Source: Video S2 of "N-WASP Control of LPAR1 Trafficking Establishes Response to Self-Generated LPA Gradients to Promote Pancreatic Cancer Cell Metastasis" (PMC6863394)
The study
The authors use mouse pancreatic ductal adenocarcinoma cells to study how the actin regulator N-WASP and the signalling lipid lysophosphatidic acid (LPA) relate to cell migration and tumour spread.

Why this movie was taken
To test the role of LPA receptors in migration in a serum gradient. Cells on fibronectin-coated glass, serum-starved overnight, were filmed by transmitted light (no fluorescence) on the bridge of an Insall chamber with a 20% serum gradient. Left column: DMSO (vehicle). Right column: KI16425 (10 µM), an antagonist of LPA receptors LPAR1/3. Rows from top: 15N (rescue), KPC, 35N (rescue), and 15N (rescue) again. KPC cells have N-WASP; 15N and 35N come from N-WASP-deleted tumours with GFP-N-WASP put back. Images every 30 min for 48 h. The gradient direction is not labelled; the scale-bar length is not given. The bottom row has its own clock, shows no chamber edges, and its conditions are unsure.

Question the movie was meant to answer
Does the antagonist change how these cells move, in direction or speed, in a serum gradient?

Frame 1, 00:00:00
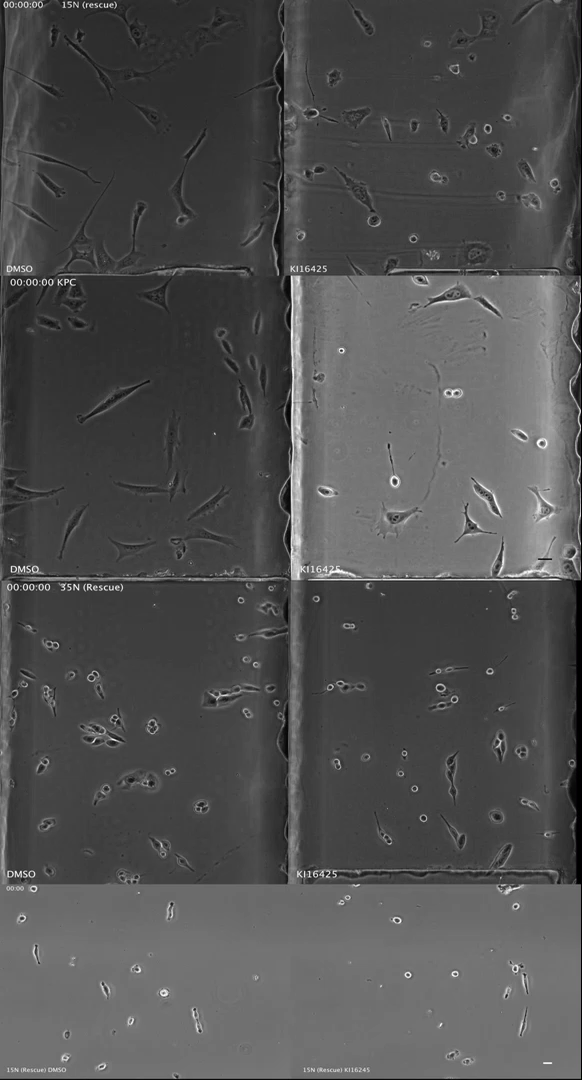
These mouse pancreatic cancer cells crawl singly on fibronectin: actin polymerisation pushes out the front, integrins grip the matrix, and myosin contraction pulls in the rear. N-WASP, present in KPC and restored in 15N and 35N, activates Arp2/3 to build branched actin, and in other cells it also supports endocytic trafficking. Serum carries many attractants, including LPA, which LPAR1/3 relay through G proteins to Rac, Rho and other regulators of actin and contractility. The gradient, presumably running from one bridge edge to the other, therefore asks whether blocking these receptors removes the cells' sense of direction, their ability to move, or both.

At the start, the cells are sparse and share no obvious orientation. Many are spindle-shaped or several-pointed, so they are already adherent and often polarised despite starvation. In the antagonist chamber, one KPC cell spreads a broad, ragged protrusion opposite a tapered end, and a rounded cell keeps a long tether, probably an unretracted tail. Bright, rounded cells could be dividing, poorly attached or dying; the touching pair may be daughters. 35N cells are more often rounded or clustered, and the top-row 15N antagonist field already holds more compact cells than its control, so shape alone cannot be credited to the drug. Movement cannot yet be judged.

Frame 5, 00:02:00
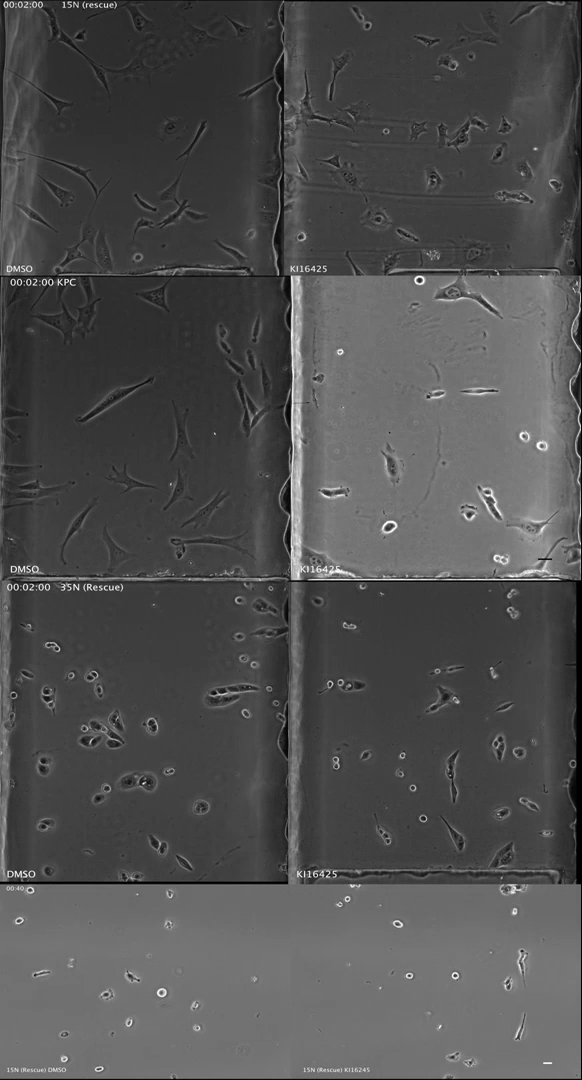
Over these two hours, KPC cells under antagonist repeatedly dismantle and rebuild their adhesions, so blocking LPAR1/3 has not stopped spreading or protrusion. The touching pair elongates and separates into two slender cells, supporting the idea that they were daughters finishing division and respreading. The tethered round cell flattens along its tether without visibly dividing, so that strand probably acted as an anchor for respreading rather than just a trailing tail.

The broad, ragged cell first lengthens into a spindle, then rounds up within the last half hour. Mitotic entry is likely, with adhesion loss as the alternative. The nearby three-pointed cell also rounds, then extends ragged protrusions again.

Many compact 15N cells under antagonist have now spread, so their initial shape was partly transient. Vehicle-treated KPC cells change shape more than position, and most 35N cells stay put. No shared direction is apparent in either treatment yet.

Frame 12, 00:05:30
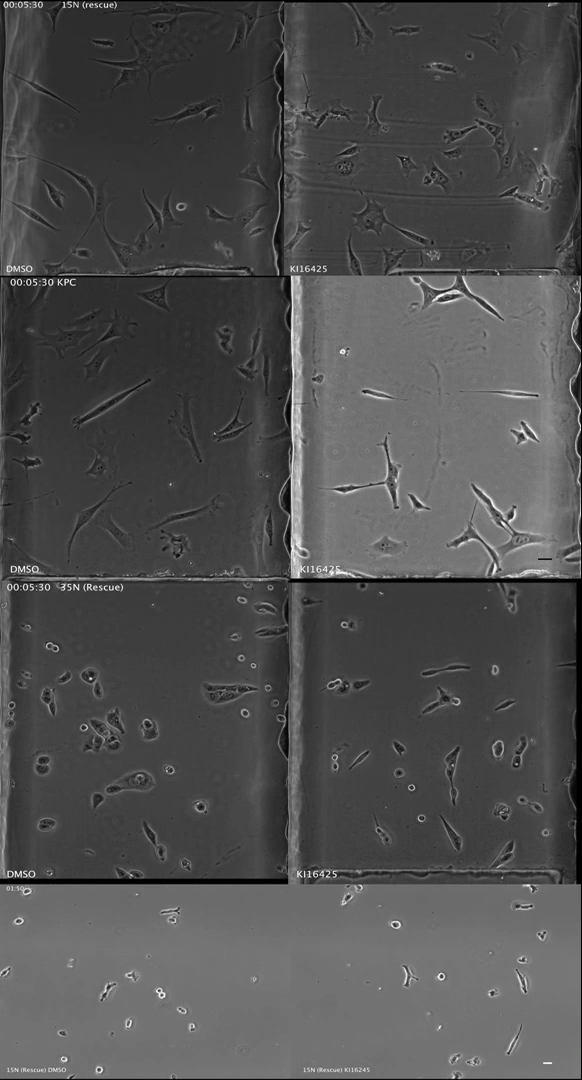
KPC cells under antagonist keep completing division, respreading and crawling, so LPAR1/3 signalling is not strictly required for any of the three. The cell that probably rounded for mitosis at 2 h blebs and pinches into two by 2.5 h; the daughters stay linked by a thin strand until about 4.5 h, then part. Near the top, another cell rounds, becomes a pair and flattens within about an hour. Divisions this soon after starvation suggest these cells never fully left the cycle, plausibly because of oncogenic Kras.

The two slender daughters noted earlier move steadily apart, each with a tail trailing toward its sister. They can therefore polarise and persist, but in opposite directions, as expected from division-axis or contact cues rather than a shared attractant.

Vehicle KPC cells reshape with modest displacement, 35N cells mostly remain put, and neither treatment shows a common heading yet. The bottom row's clock advances only about 70 minutes, so its displacement cannot be compared directly.

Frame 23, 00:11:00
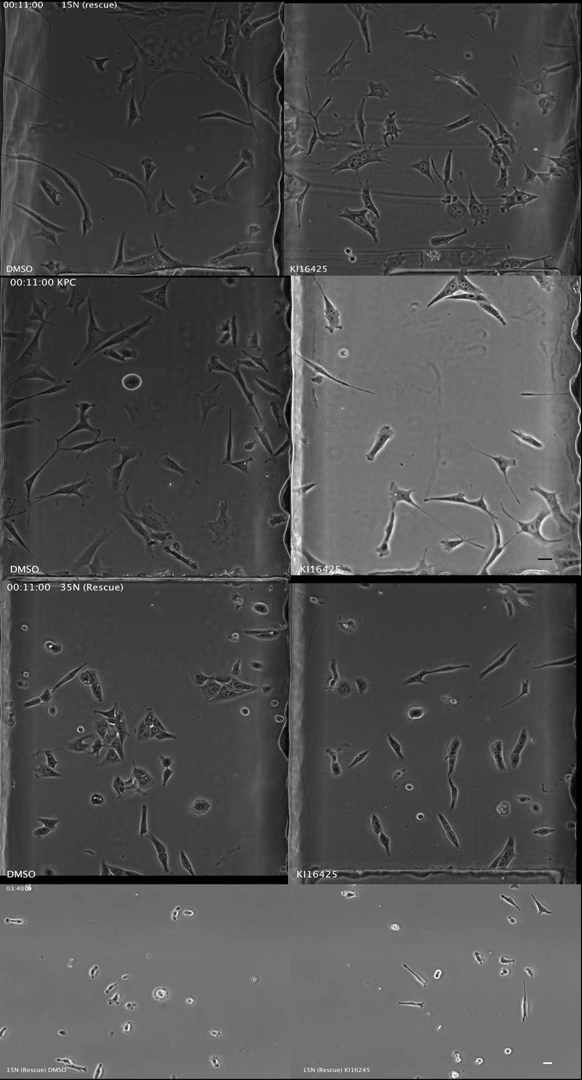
KPC cells under antagonist now show that crawling is easier for them than letting go behind. The two slender daughters reach opposite edges of the bridge by about 8 h, so both held their polarity for hours, again without a shared attractant direction. One daughter's tail tip stays anchored while its body passes over the edge, and recoils only between 10 and 11 h; its sister's tail shortens gradually. Macrophages lacking RhoA and RhoB retract tails poorly (PMC4848558), so LPAR1/3 blockade could delay rear release by weakening Rho, but strong fibronectin adhesion could do the same, and two cells cannot decide it.

Lower in that chamber, a spindle turns into a blebbing, bright pair at 6.5 h that respreads within about an hour, probably another division. Touching neighbours later separate, consistent with weak cell–cell adhesion.

Vehicle KPC cells divide in the same way: a small cell rounds by 9.5 h, is two by 10 h and spreads by 11 h, beside a long spindle that also rounds by 10 h. Vehicle KPC cells that travel from about 6 h mostly shift toward one bridge edge, a first hint of a common heading, though from few cells; antagonist-treated cells show none. Many vehicle 35N cells spread yet remain clustered.

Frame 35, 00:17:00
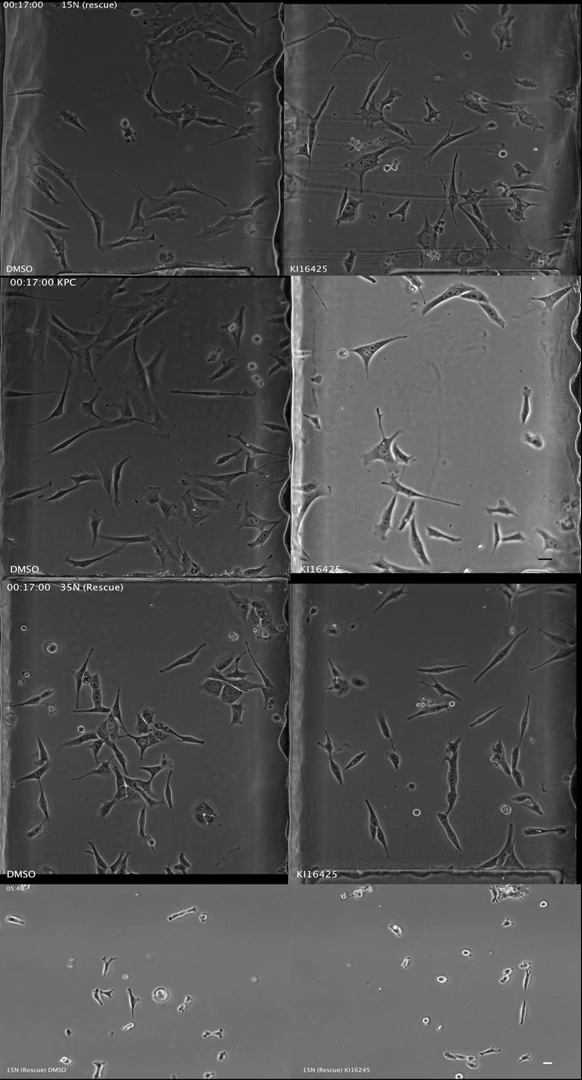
KPC cells under antagonist keep cycling, and one lineage can be followed through a whole cycle. The slender daughter that had reached one bridge edge slides back along its own process by 11.5 h, shortens by 12 h, rounds by 13 h and is a pair by 13.5 h; its two slender daughters separate over the next hour or two. It came from the pair already dividing at 0 h, so this cycle took roughly 13–14 h. LPAR1/3 blockade therefore spares adhesion disassembly, cytokinesis and respreading in this cell, and its reversal shows that even a long-held heading can be given up.

Rear release still looks costly. The cell above that division turns sideways and pulls free of its long tail around 14 h, apparently leaving the strand on the fibronectin. Membrane tearing at strong adhesions is a likely cause; weak Rho-driven contraction is only a guess, since another cell crawls off from its neighbour with its tail intact.

The rounded vehicle KPC cell blebs at 11.5 h and has probably respread by 13 h, consistent with mitotic exit, though daughters are not distinct. Vehicle 35N cells extend processes and their cluster loosens; antagonist-treated 35N spindles reshape largely in place. KPC cells move and turn in differing directions, so no antagonist effect on heading is established.

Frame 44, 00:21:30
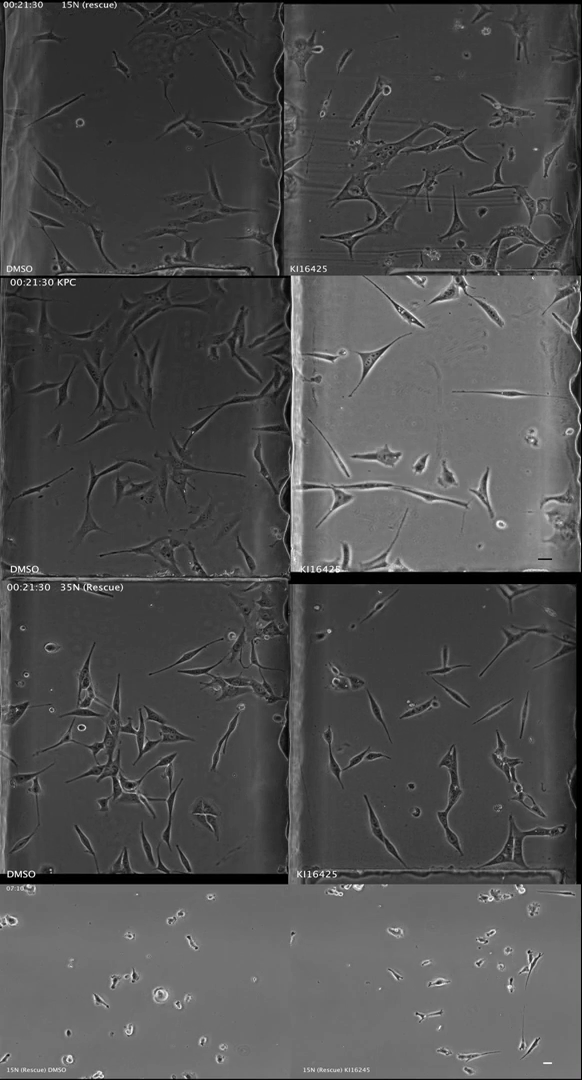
KPC cells under antagonist can still establish and switch a polarity axis quickly, but an axis is not the same as a heading. One spindle near a bridge edge, lying parallel to it at 17 h, broadens by 18 h and is drawn out perpendicular to it by 18.5 h. It then lengthens at both ends with little net travel, so neither end wins as the front. That is the presumed gradient axis, but one cell cannot show sensing. The three-pointed cell likewise lengthens its arms yet stays put, probably through competing protrusions and firm adhesions.

Contacts remain temporary: two ragged cells press together, then separate by 21.5 h, while spindles below them line up end to end, perhaps guiding one another by contact. A small slender cell nearby rounds by 21 h; mitosis or detachment are both possible.

Vehicle KPC cells rearrange and elongate in varied orientations, but those that travel lean about three to one toward the bridge edge favoured earlier. Antagonist-treated KPC cells lean that way too, more weakly and in smaller numbers, so the treatments cannot yet be separated by heading. Antagonist-treated 35N spindles mostly hold position, and the vehicle 35N cluster persists.

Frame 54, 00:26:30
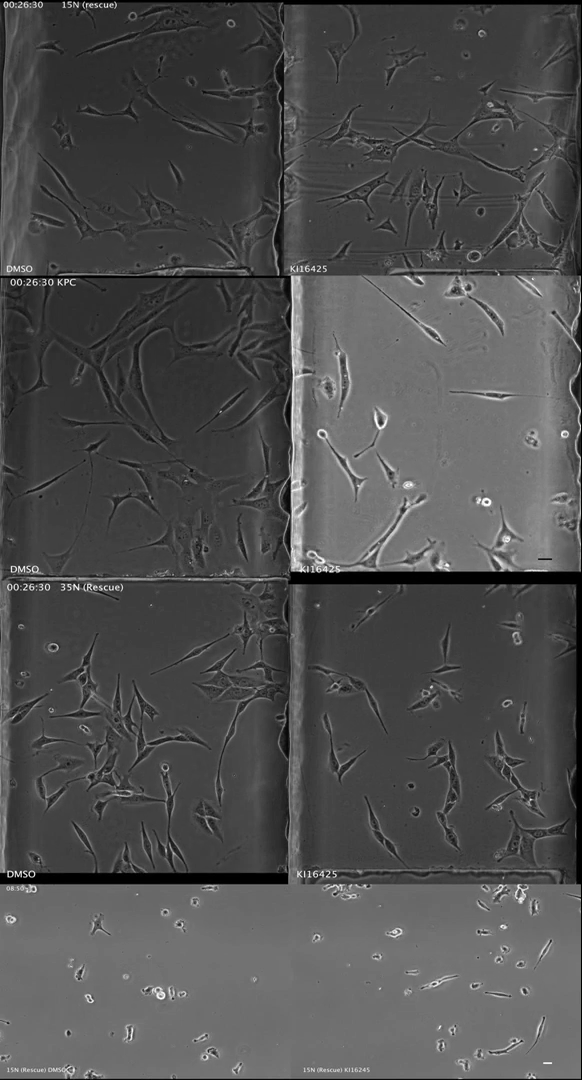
KPC cells under antagonist can resolve a contest between protrusions, so LPAR1/3 signalling is not essential for choosing an axis. The three-pointed cell, long stalled, lets one arm thin to a fibre between about 24 and 25.5 h. By 26.5 h it has lost that arm and become a spindle lying parallel to the bridge edge, across the presumed gradient. Myosin pulling against weakening adhesions probably drives this. The horizontal spindle holds its axis with little travel, so polarity still need not produce migration.

One of the ragged cells that had separated becomes slender, rounds by 22 h and is a bright doublet at 22.5 h. One half spreads by 23.5 h while the other stays round, so a division with one failed or dying daughter is likely. The small cell that rounded at 21 h is different: it stays round against a neighbour, favouring detachment or death. One of the end-to-end spindles forms a bright lobed body by 24 h and has respread by 25 h, but two daughters cannot be made out. The remaining ragged cell pulls into a bright teardrop on a long tail, through retraction or mitotic entry.

Vehicle KPC cells have begun to join end to end, arching along one side of a cell-free space by 26 h. 35N clusters persist in both treatments.

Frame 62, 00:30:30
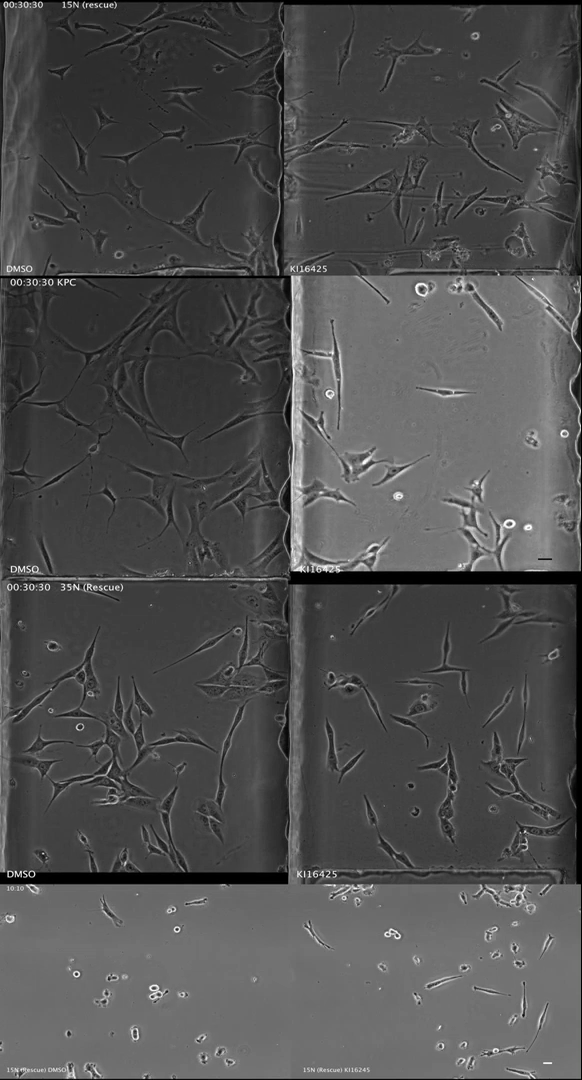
KPC cells under antagonist now convert polarity into travel, but not along one heading. The long-stalled horizontal spindle shortens its trailing process and moves toward one bridge edge. Meanwhile a lower cell moves the opposite way, drawing out a long tail that still holds at 30 h and is gone by 30.5 h. Rear release is therefore possible with LPAR1/3 blocked, weakening the idea that it depends on them. A third spindle slides back along its long, thin process between 27 and 28 h, so such strands can guide reversal rather than mark a passive rear.

The bright teardrop probably was entering mitosis: it rounds by 27 h, elongates by 28.5 h and respreads by 30 h, although daughters are hard to separate from touching neighbours. A bright doublet also flattens, probably after division. The small cell beside the edge spindle stays round from about 28.5 h, perhaps detaching or dying.

Lower cells gather, possibly through contact or shared attraction. Vehicle KPC cells behave differently: they settle into arcs of end-to-end cells that now enclose most of the cell-free space, and the few that travel lean toward the bridge edge favoured before. Stable contacts and crowding probably slow them more than any loss of signalling. 35N clusters largely persist.

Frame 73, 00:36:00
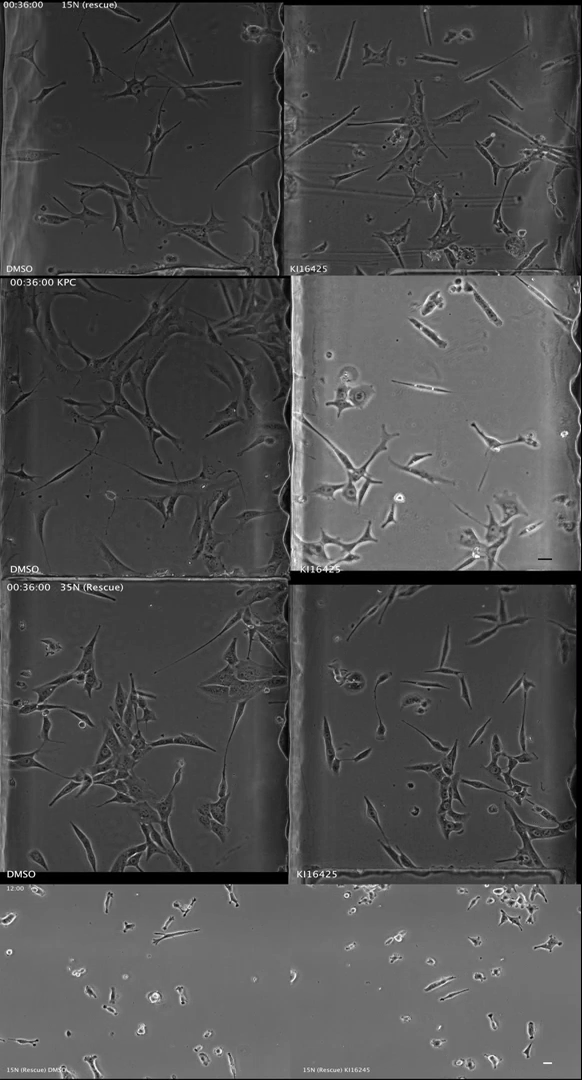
KPC cells under antagonist leave their neighbours and keep dividing, so LPAR1/3 blockade spares dispersal and proliferation. One cell crawls out of the lower cluster toward one bridge edge, staying tied to it by a long tail at 34–35.5 h that thins and is nearly lost at 36 h. Another leaves the same cluster up the bridge, becoming Y-shaped with a thin trailing process. Their divergence fits escape from crowding or contact repulsion better than one shared attractant direction. The central spindle stays polarised but nearly stationary.

The large round cell at the top remains round until 34 h, becomes a doublet by 35 h and spreads by 36 h. This probably reflects a slow mitosis, perhaps from spindle-checkpoint delay in chromosomally unstable cells. A lower round cell blebs, forms a pair and flattens faster.

The small round cell beside the edge spindle puts out short processes by 31.5 h, so it was alive. It looks paired at 32.5–33 h only because a separate cell crawls in from the bridge edge and presses against it. The adjoining spindle collapses into a blebbing mass by 33.5 h, and a smooth, swollen disc then lies in its place, more like death than division, while the other two spread.

Vehicle KPC cells barely travel within their network; the little drift that remains is toward the bridge edge favoured before.

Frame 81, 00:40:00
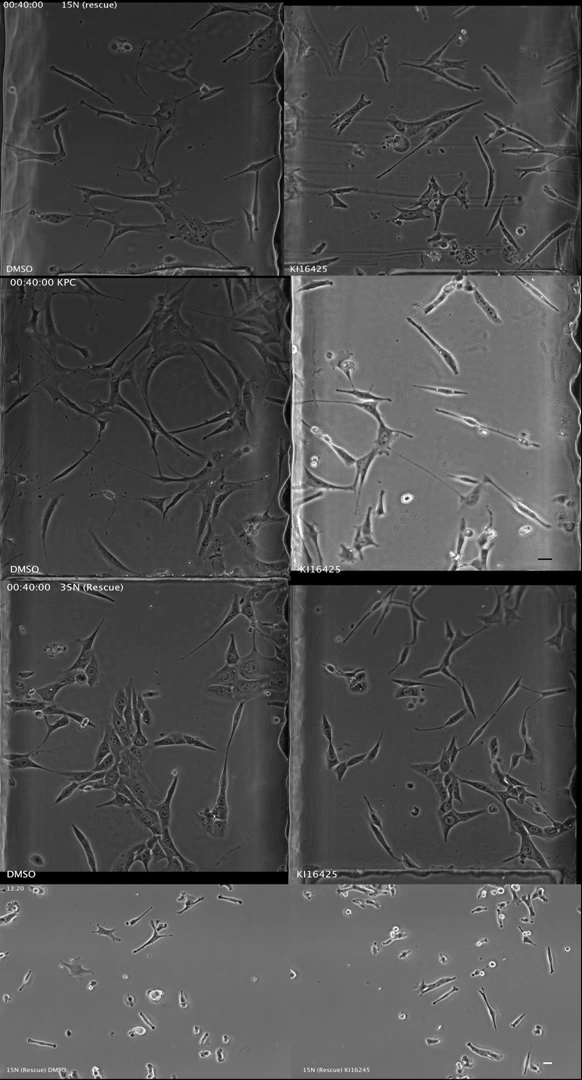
KPC cells under antagonist still extend broad fronts and travel, but advancing at the front and releasing the rear remain poorly coupled. The upper spindle opens a ragged lamella at its lower end by 37.5 h while its tail tip stays anchored; by 40 h that front has narrowed, leaving a longer cell rather than a relocated one. Arp2/3-driven protrusion probably outran detachment, then collapsed under tension.

The cell that had left the lower cluster now reverses. Its body goes back toward that cluster, while its former front, held near the branched cell, stretches into a long strand that still holds at 40 h. A cell that returns was not simply repelled by its neighbours or climbing a steady gradient; front and rear exchanged roles instead. The Y-shaped cell, by contrast, loses its trailing process within 30 minutes, so release is variable rather than blocked.

Beside one bridge edge, a broad cell becomes a bright doublet by 37.5 h and flattens by 38.5 h, probably another division. A lone round cell, the unspread half of the 22.5 h doublet, has still not spread after about 17 h. That is far too long for an ordinary mitosis, so it is probably detached, arrested or dead.

Vehicle KPC cells keep their end-to-end network around a cell-free space, and the vehicle 35N cluster persists. No shared heading separates the treatments in this interval.

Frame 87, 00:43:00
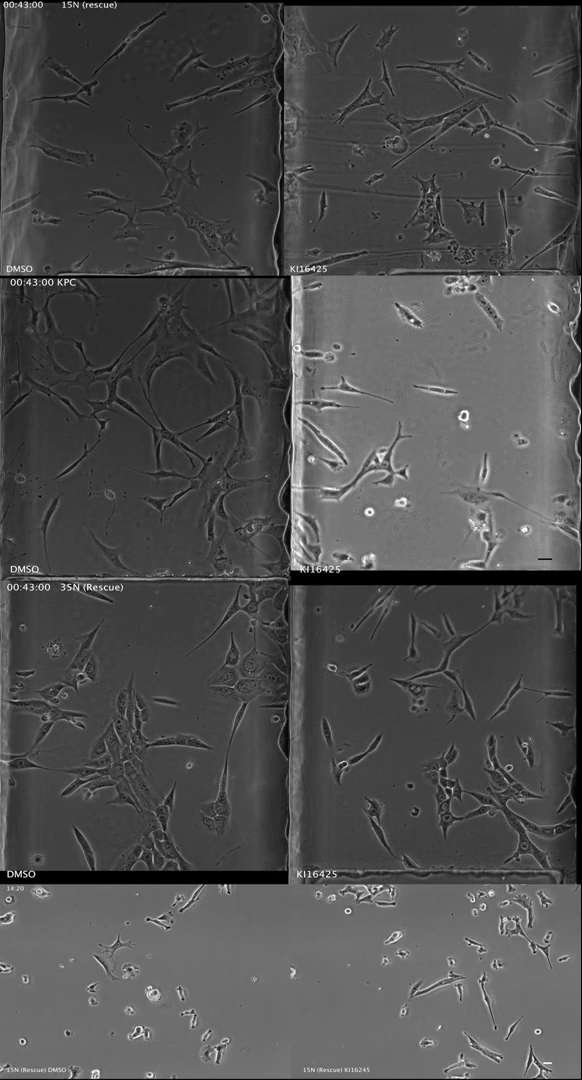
KPC cells under antagonist can lose the contest at the front as well as at the rear. The upper spindle, whose tail stayed anchored, collapses toward that tail between 40.5 and 41 h, abandoning its advanced end. Its front adhesions probably yielded first under contractile tension, so protrusion produced no lasting travel. The long strand beside the branched cell disappears around 42.5 h, and that cell sheds its upper neighbour within 30 minutes, so attachments still break. Another spindle does the reverse: its body crawls onto one bridge edge while its tail tip stays fixed beside the broad cell of the lower cluster, stretching a tail across part of the bridge.

The elongated cell in mid-bridge, formerly Y-shaped, retracts and rounds by 41 h, then stays compact for two hours; mitotic entry and simple loss of adhesion are both possible. The lone round cell turns ragged at 43 h without splitting, which fits a poorly attached or dying cell rather than a late division.

Vehicle KPC cells barely alter their network around the cell-free space, and travel much less than antagonist-treated KPC cells. In 15N, however, vehicle cells reposition more than antagonist-treated cells. The mobility difference thus reverses between lines, arguing against a simple drug effect on speed; crowding in the vehicle KPC network is the likelier brake.

